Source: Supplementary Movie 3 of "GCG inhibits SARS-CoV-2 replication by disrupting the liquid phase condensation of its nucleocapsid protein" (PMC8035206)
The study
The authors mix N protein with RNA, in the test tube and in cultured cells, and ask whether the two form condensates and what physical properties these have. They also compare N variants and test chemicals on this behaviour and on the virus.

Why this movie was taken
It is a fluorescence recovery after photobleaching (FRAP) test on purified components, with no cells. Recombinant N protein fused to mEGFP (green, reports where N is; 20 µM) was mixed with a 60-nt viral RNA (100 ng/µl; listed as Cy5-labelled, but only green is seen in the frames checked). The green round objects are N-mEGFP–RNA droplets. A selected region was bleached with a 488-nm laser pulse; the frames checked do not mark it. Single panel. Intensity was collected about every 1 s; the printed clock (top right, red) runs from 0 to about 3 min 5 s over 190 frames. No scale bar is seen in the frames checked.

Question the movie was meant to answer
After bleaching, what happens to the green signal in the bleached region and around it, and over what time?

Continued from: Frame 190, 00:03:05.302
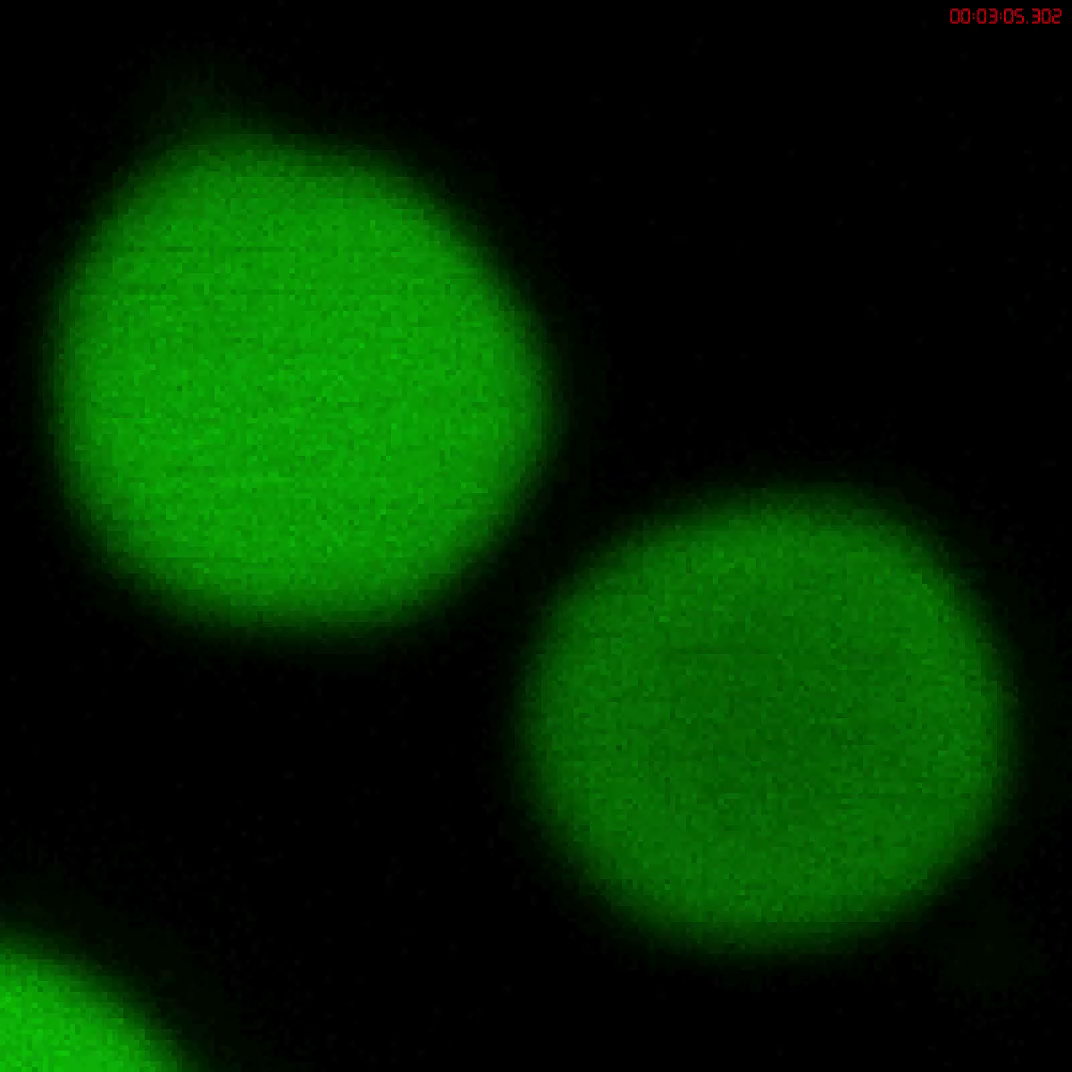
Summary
SARS-CoV-2 N protein and viral RNA form dense droplets in N-poor solution, probably held together by many weak, reversible contacts. Between 0.26 and 1.3 s the laser cut mEGFP signal in most of one droplet to about a sixth, sparing a thin shell, while the outline held, so N probably stayed in place and only its tag went dark. In the next second the signal rose a little everywhere at once, probably mEGFP leaving temporary dark states. By 7 s the shell's inner border had blurred. Bright N then spread inward, reaching deep into the droplet by about 45 s and slowing thereafter. The centre was still gaining slowly when the movie ended. A central dip remained, and the whole droplet stayed dimmer than its unbleached neighbour. The dense phase thus lets N move, but slowly, probably because each molecule must repeatedly release and rebind RNA and other N. No clear flow, fusion or dissolution accompanied this.

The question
Signal partly returns to the bleached region, mainly from margin to centre, over tens of seconds to minutes. In display brightness the centre goes from 17% of its starting level to about 23% at 7 s, 34% at 45 s, 48% at 117 s and 54% at the end, or about 60% of the neighbour's centre by then. The margin ends at about 80% of the neighbour's margin. The surrounding shell first dims during bleaching, then recovers partly and widens; the neighbour itself loses about 8%, mostly after the first 80 s. The movie clearly shows slow, incomplete return of N, but only partly explains it. Nearly all of the section was bleached, so a scarce supply of bright N, slow diffusion and an immobile fraction cannot be separated. RNA movement is not tested. In another study, N–RNA droplets recovered only about 12% in two minutes (PMC7820290), so mobility probably depends on the construct, RNA and conditions.

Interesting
First, the margin gains signal without the shell being used up, yet stays dimmer than the neighbour. N may enter from solution, slowly, or from above and below the plane. Gain from outside the plane's bright shell is fairly certain after the first seconds; the route is not. Compare whole-droplet with small central bleaches, using z-stacks, and follow a droplet bleached throughout its depth to measure self-recovery of mEGFP.

Second, the neighbour keeps its angular outline and bump, softened at most slightly, for three minutes, while N moves in the bleached droplet. In the paper's fusion movie, two N–RNA droplets merged and smoothed to an oval in about 40 s, so slow flow alone is a weak explanation unless these droplets have aged. Glass adhesion or an out-of-focus droplet could also explain it. Bleach the Cy5-RNA, and time droplet fusion at different ages on non-stick surfaces.

Third, the central dip fades in place but outlasts three minutes. Simple diffusion inward from the measured margin at one speed does not fit well: the centre brightens sooner than it predicts (35% against 26% at 45 s, corrected for the neighbour) and ends lower (about 59% against 65%). Bright N from above or below and returning mEGFP could explain the early excess, and N in long-lived contacts the late shortfall. The mismatch is clear for this simple in-plane model, its cause uncertain. Record longer, vary bleach-spot size, and vary RNA length or salt: recovery time should rise with spot area if diffusion limits it, but not if unbinding does.

